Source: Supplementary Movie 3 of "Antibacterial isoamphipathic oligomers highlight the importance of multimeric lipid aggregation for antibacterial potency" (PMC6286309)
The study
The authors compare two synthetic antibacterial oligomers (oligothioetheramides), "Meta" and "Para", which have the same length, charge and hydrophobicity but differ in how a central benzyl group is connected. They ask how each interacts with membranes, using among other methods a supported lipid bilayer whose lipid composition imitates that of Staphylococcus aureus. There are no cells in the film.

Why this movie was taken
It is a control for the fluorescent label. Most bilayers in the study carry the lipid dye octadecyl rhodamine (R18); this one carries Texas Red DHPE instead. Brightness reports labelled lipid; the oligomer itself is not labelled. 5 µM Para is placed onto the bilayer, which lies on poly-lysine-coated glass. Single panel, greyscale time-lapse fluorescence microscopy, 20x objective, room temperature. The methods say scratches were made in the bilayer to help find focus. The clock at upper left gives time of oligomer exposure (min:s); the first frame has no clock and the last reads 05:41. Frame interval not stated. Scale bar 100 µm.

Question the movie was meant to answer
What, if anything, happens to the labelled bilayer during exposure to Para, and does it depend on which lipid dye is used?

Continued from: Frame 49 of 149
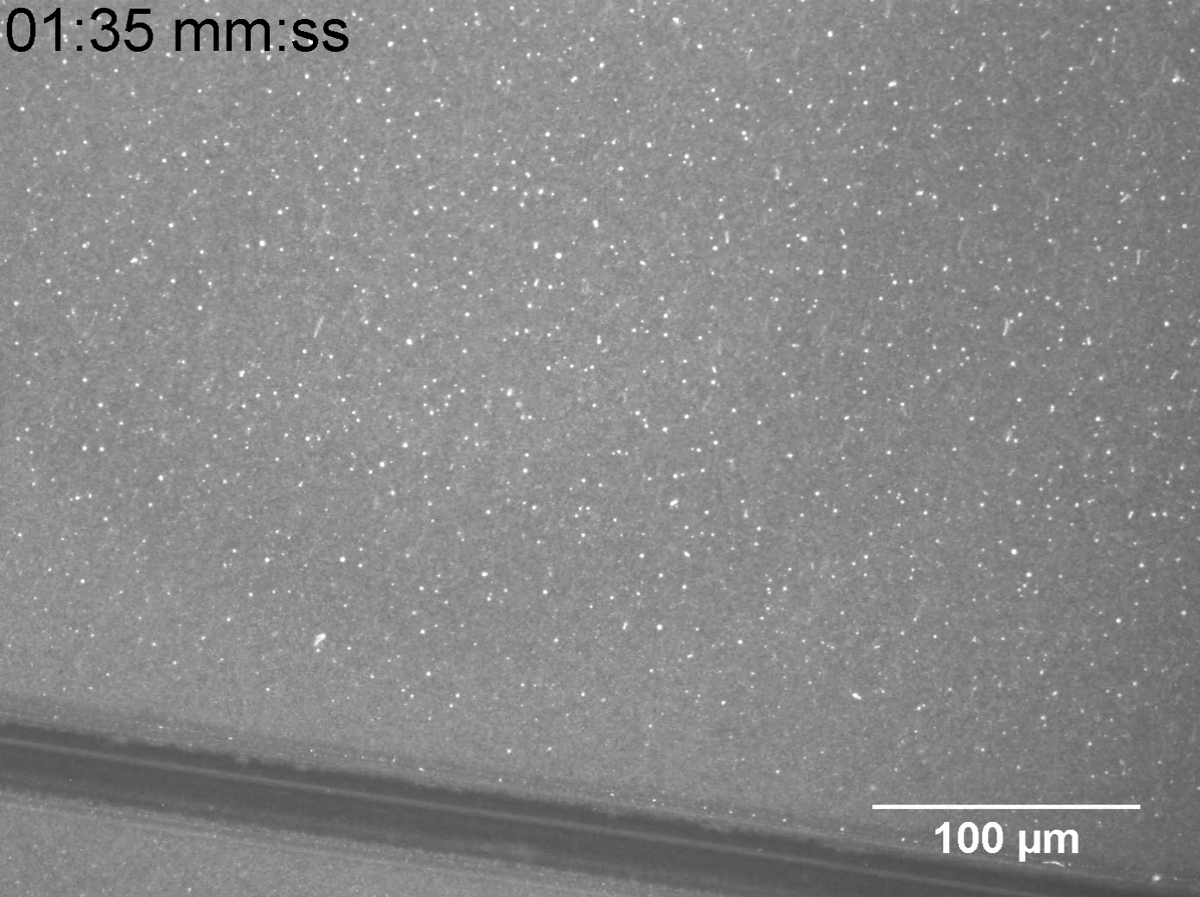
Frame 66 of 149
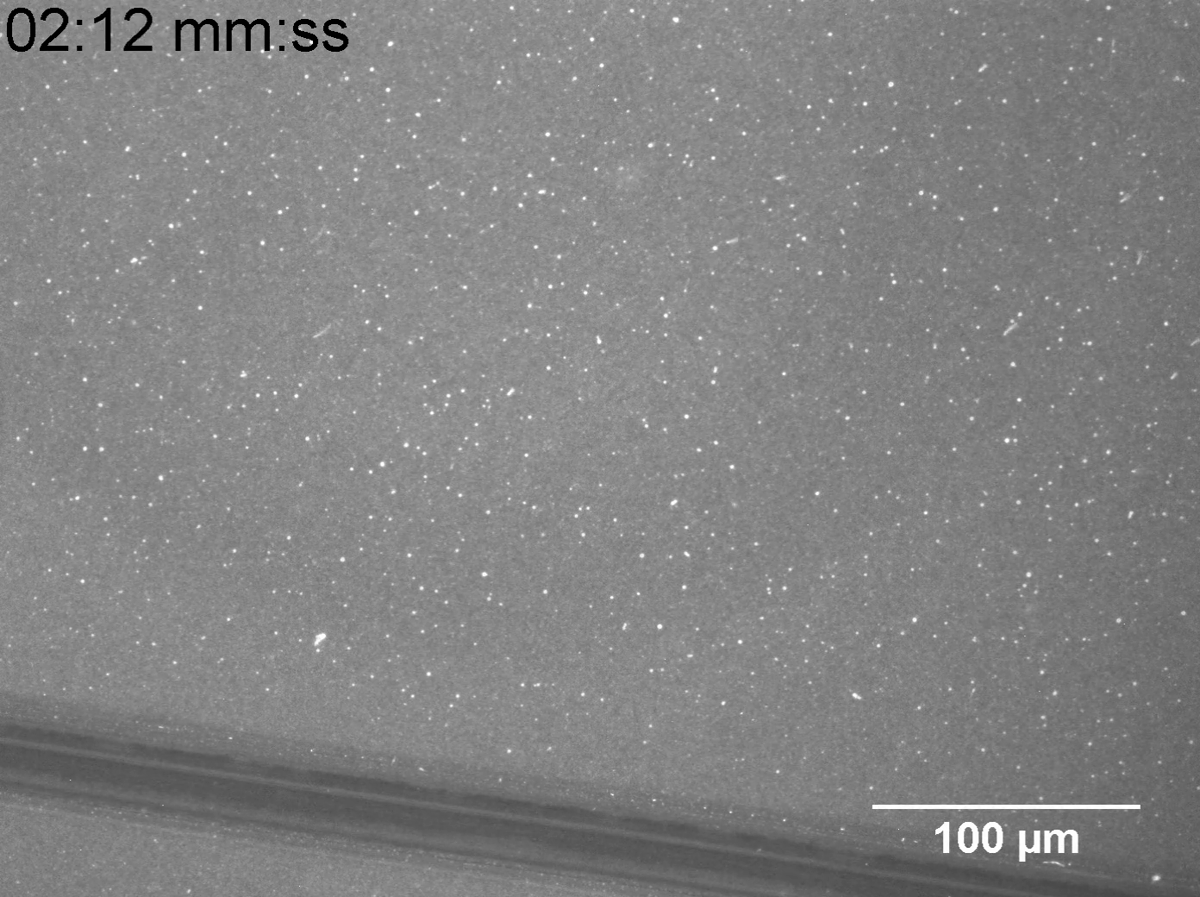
Some buds now give up their lipid. Between 1:35 and 2:12 about a quarter of the labelled points fade to less than half their brightness while staying in place, many over roughly 10 to 20 s, whereas most others keep their brightness. Bleaching or defocus would dim neighbours alike, and a bud breaking away should vanish abruptly, so these buds are probably draining or flattening back into the sheet, although Para dissolving them is possible.

The free edges change too. The lobes that had crept into the scratch dim somewhat more than the sheet and merge with the faint band already bordering it, while parts of the gap beside them brighten a little. Edge lipid is therefore probably thinning out over the glass; loss to solution could also contribute.

Several surviving rods, including the longest, have swung to new angles at nearly unchanged positions, supporting flexible tubules tethered to the sheet and turned by shifting flow. This strengthens flow as a contributor to their earlier apparent shortening, without excluding retraction. A faint blur now over the sheet is probably lipid drifting above it; its origin is unclear. The main sheet still shows no holes.

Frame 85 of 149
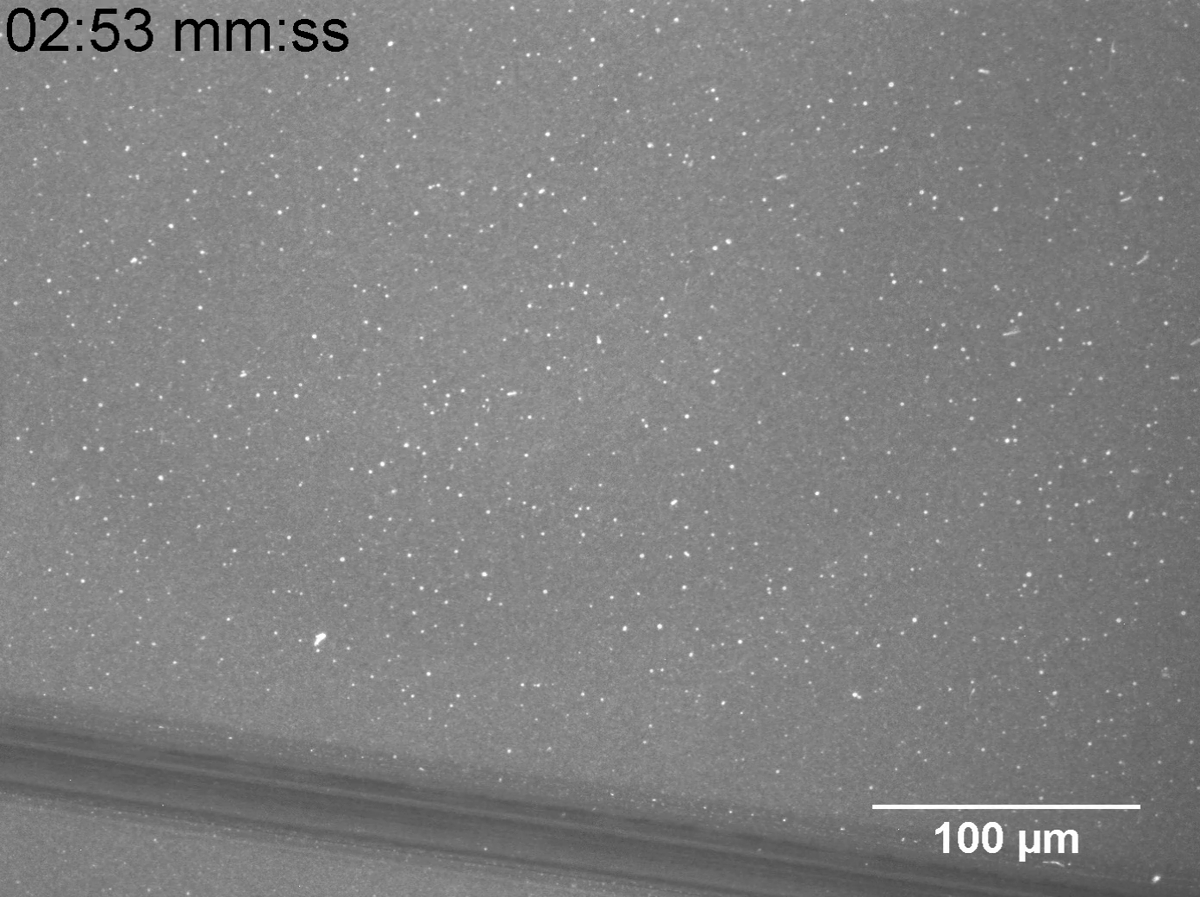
Lipid is now filling the scratch. The middle of the gap brightens while the sheet and the lobed edge hold nearly steady, so the dark boundary is closing because label arrives in the gap, not mainly because the margins lose it. The thin strip loses contrast as its surroundings catch up. Lateral spread of a thin film over the glass would do this, with Para perhaps loosening lipid held by polylysine; lipid settling from solution onto the bare glass could contribute. Extraction alone would not brighten the gap.

Over the main sheet, most buds stay fixed and new ones are rare, though a few more fade. Two long tubules shorten within seconds into a bright point at one of their former ends; one of them, about 9 µm long, is seen part-way retracted before it becomes compact. This favours collapse into buds, although a tubule standing upright could look similar. Flow has not stopped: a blurred particle, probably lipid above the sheet, drifts steadily out of view at about 3 µm/s, which weakens slackening flow as the explanation for these two changes. The sheet still shows no holes, so Para's action here looks like slow relaxation rather than wholesale removal.

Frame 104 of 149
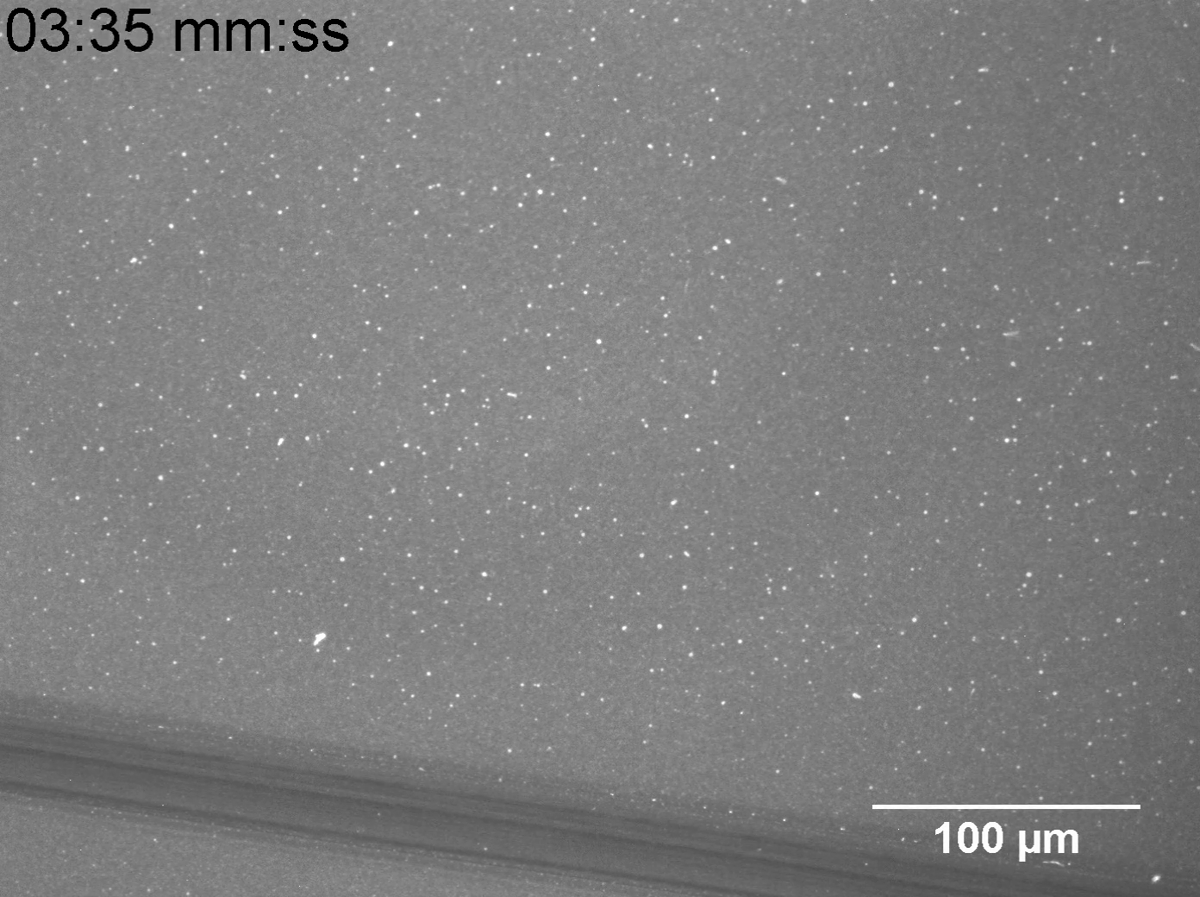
The bilayer keeps relaxing slowly, with its free edges still exchanging or losing lipid. The lip of intermediate brightness along the scratch and the thin lipid strip inside fade further into the gap, leaving faint bands parallel to the scratch. This fits slow lateral redistribution, although extraction by Para is not excluded.

Most buds stay fixed. A rod near one side of the field has become a compact point, and an elongated structure near mid-sheet has rounded up, adding support for tubule collapse. Other rods keep their places but swing toward a shared direction, as tethered flexible tubules would in flow.

A lipid particle from solution shows that flow: it drifts as a blur at about 4 µm/s, then sharpens and slows to under 1 µm/s, as expected where fluid slows near the surface. It seems to be settling onto the sheet, so at least this late bright structure did not bud there. The main sheet shows no visible holes.

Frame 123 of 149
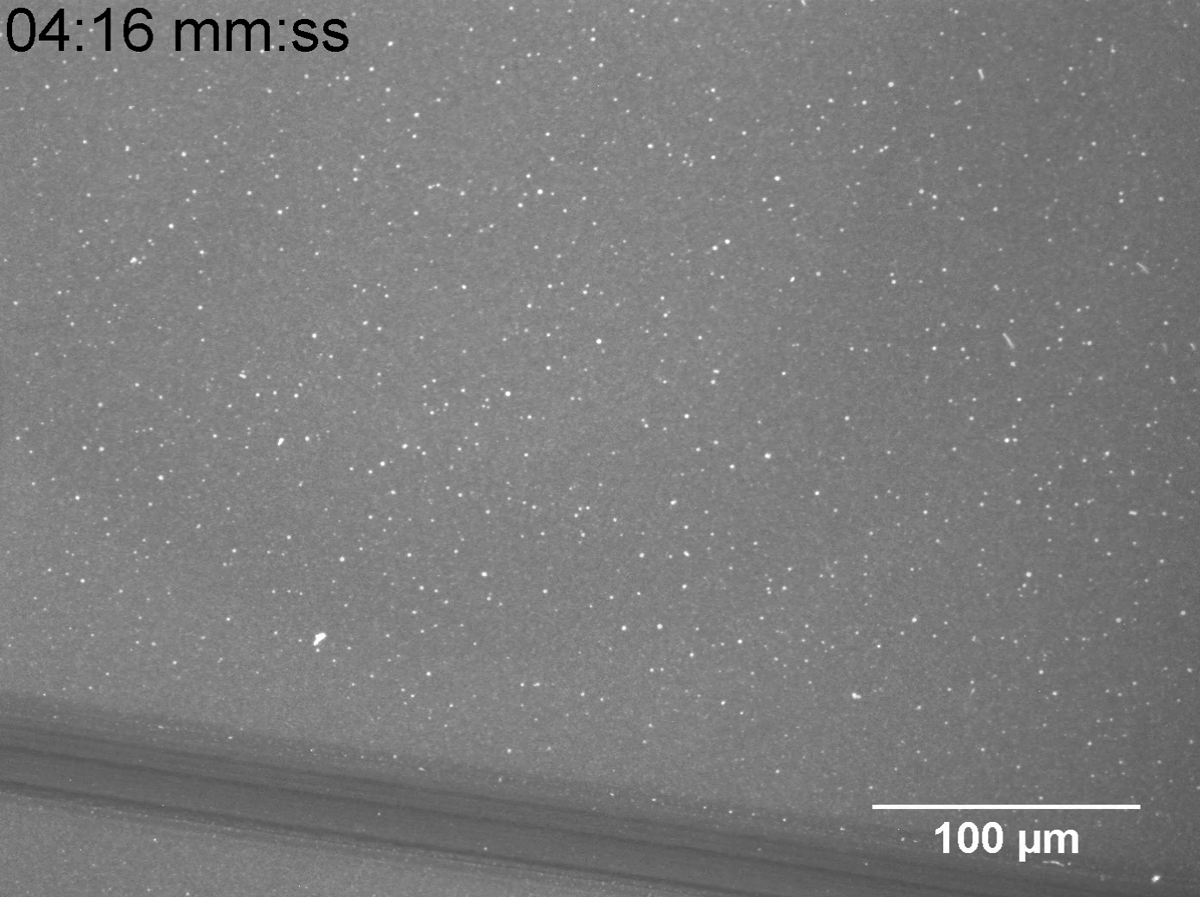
The bilayer is in slow relaxation, but individual tubules still collapse quickly. One rod near mid-sheet, about 4 µm long, swings but keeps much of its length until about 4:10, then some 2 s later is a single brighter point at one of its former ends. A second, fainter rod also ends as a compact point. Gathering the same labelled lipid into less area fits retraction into a rounded bud, perhaps when Para redistributes between leaflets and the tube shape is no longer favoured. Other rods stay long and swing together to a steeper angle, so flow has not simply died away, though a tubule tipping upright remains possible.

Not every new point is a bud: a blur above the sheet at 3:48 is sharp by 3:54, about 9 µm away, and then stays fixed, as a lipid particle landing from solution would.

Most buds hold their places and the scratch margins barely change. With no visible holes, Para's net effect here remains reshaping without obvious large-scale removal.

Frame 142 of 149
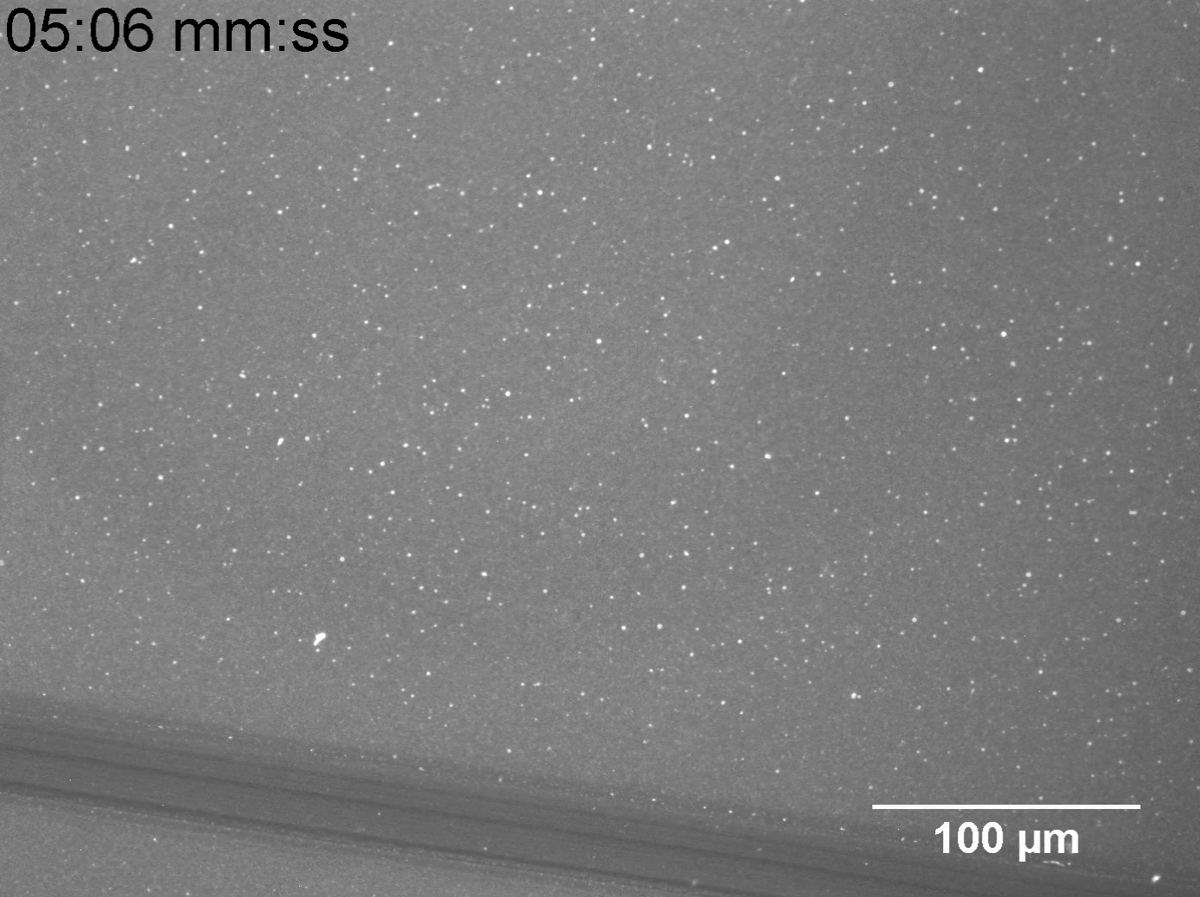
Most of the few prominent tubules left on the sheet are collapsing into buds. One rod about 6 µm long near mid-height is intact at 4:23 and a single brighter point by 4:29, and two more on the same side of the field become compact points by about 4:38. Each point lies at the same end of its former rod, presumably the anchored, upstream end. A tether retracting into its base would do this, with membrane tension or a cheaper rounded shape pulling the lipid back once the Para-driven area imbalance between leaflets eases. Tubules tipping upright on their anchors could also leave a point there, but separate, lasting collapses make that less likely. A rod close to the edge of the field still keeps its length and turns.

Elsewhere the bilayer is nearly static: buds stay fixed, the scratch margins and faint bands inside the gap barely change, and no holes appear. Para's effect with Texas Red DHPE is therefore tubules giving way to buds, without obvious large-scale lipid loss; whether R18 bilayers match needs the companion films.

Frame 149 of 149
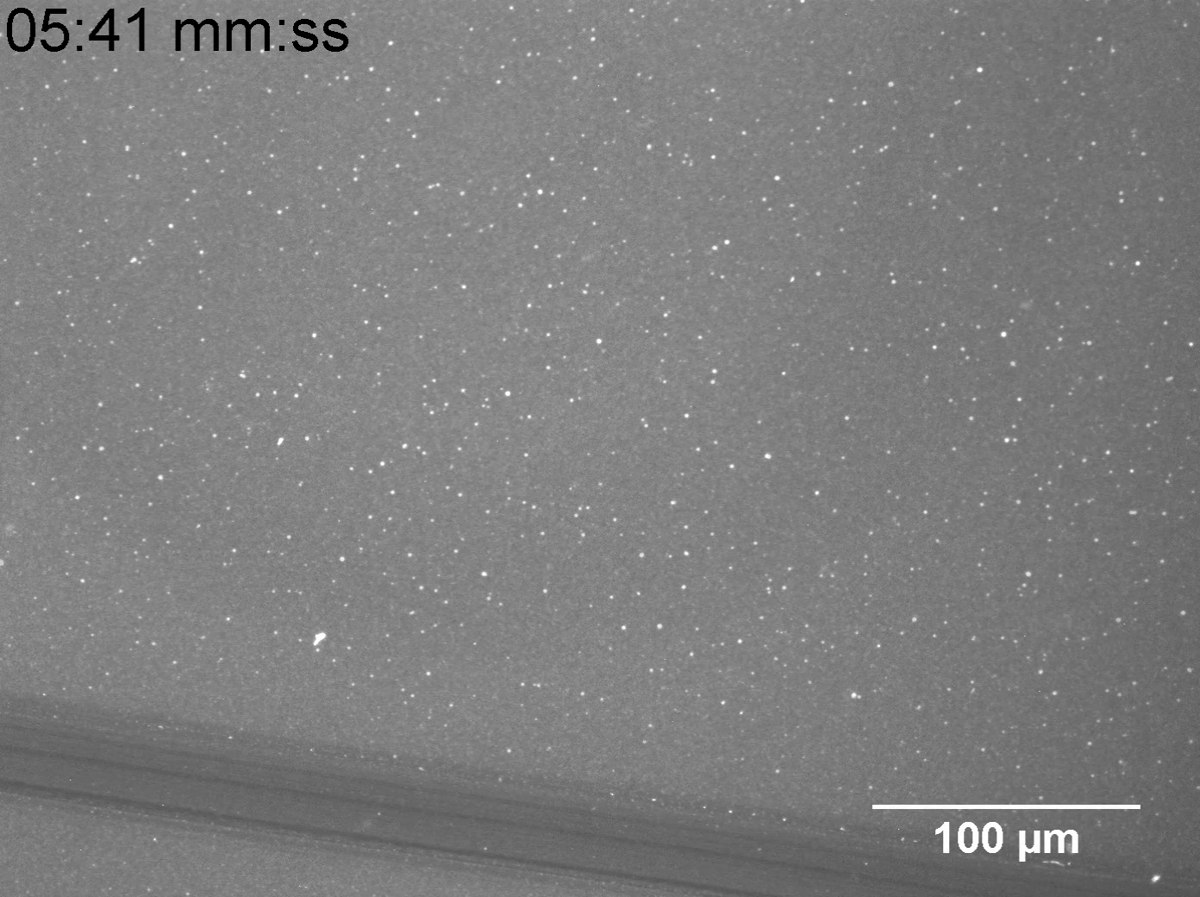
The bilayer has almost finished relaxing, but one more tubule collapses. Close to the edge of the field, a labelled rod persists to about 5:21, shortens by about 5:31 and is then a single point at one of its former ends, consistent with retraction into an anchored bud. A shorter neighbour keeps its position but changes angle, as a flexible tether would in flow.

A lipid particle is sharp at 5:06, then drifts about 40 µm, blurring and speeding up from roughly 1 to 2 µm/s. It is probably rising into faster fluid, but whether it was a bud shed from the sheet or debris skimming past is unclear.

The other buds and scratch margins stay put, and no holes appear. Over nearly six minutes, the Texas Red-labelled bilayer responds to Para by rapid protrusion, then slow relaxation in which many buds last and others fade, without obvious wholesale removal. The response therefore does not need R18, though whether it matches R18 bilayers requires comparison.

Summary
The bilayer imitates the *S. aureus* membrane, whose anionic lipids should attract cationic Para. Before exposure, and at 0:02, the labelled sheet is even and the scratch edges sharp. From about 0:04 bright points of labelled lipid appear across the sheet. By 0:15 one scratch margin has grown a fringe, and by 0:54 hundreds of points and aligned rods, probably buds and tethered tubules, cover the membrane. Para inserting mainly into the exposed leaflet probably creates excess area, which leaves the plane as protrusions and creeps outward at free edges. Short antimicrobial peptides, the temporins, also raise lipid tubules from supported bilayers (PMC8537239).

Between about 1:00 and 1:22 most rods become compact points. About a quarter of the points then fade in place by 2:12, and over a third by the end, while most others persist. Surviving tubules swing with flow and collapse one by one until about 5:31. Meanwhile the margins advance 3 to 4 µm by about 2:00 and the scratch itself brightens until it nearly matches its surroundings. At 5:41 the sheet is still continuous, without visible holes, although gradual lipid loss and bleaching cannot be separated in its overall dimming.

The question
The Texas Red-labelled bilayer is remodelled, not visibly perforated or stripped: labelled lipid gathers into points and short rods, then mainly into buds, some of which are lost. Frame 6 (0:02) shows the unchanged sheet, frames 7 to 30 (0:04 to 0:54) the onset and frames 49 to 149 the relaxation.

The movie answers the first half fairly clearly at micrometre scale, though without a buffer-only addition the link to Para rests on timing. On the dye, the companion film of Para on an R18 bilayer shows the same sequence: points within about 4 s, rods by 0:54, mainly points later, and a scratch that fills in. The course therefore does not depend on either dye. The extent may: the R18 film has roughly twice as many points at its peak, longer rods, and small dark spots in the sheet from about 3:40 that are not seen here. Brightness and contrast differ between these single films, so the dye is not shown to be the cause. Neither film can show nanometre pores.

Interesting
1. Individual tubules collapse quickly, long after the general response has slowed, each into a point at one former end (about 2 s near 4:10; also 4:23 to 4:29). Leaflet imbalance may ease until retraction wins. Moderately sure; tipping upright remains possible. Confocal stacks, or controlled flow with Para washed out, would test this.

2. The scratch fills in: its sharp dark gap (frame 6) becomes faint bands (frames 104 and 149), and it gains brightness while the sheet dims. Para may loosen lipid from polylysine and let it spread, or lipid may redeposit from solution; haze may add early on. The gain is certain, the cause is not. Photobleaching recovery within the gap, with and without Para, would separate these.

3. Buds keep their positions for minutes, yet some fade over 10 to 20 s while neighbours do not. Polylysine contacts or membrane defects may pin them, and an open neck may let some drain back into the sheet. The fixity and selective fading are clear, the causes guesses. Bleaching one bud and watching for recovery would show which are still connected; repeating exposure at the same place would show whether sites recur.

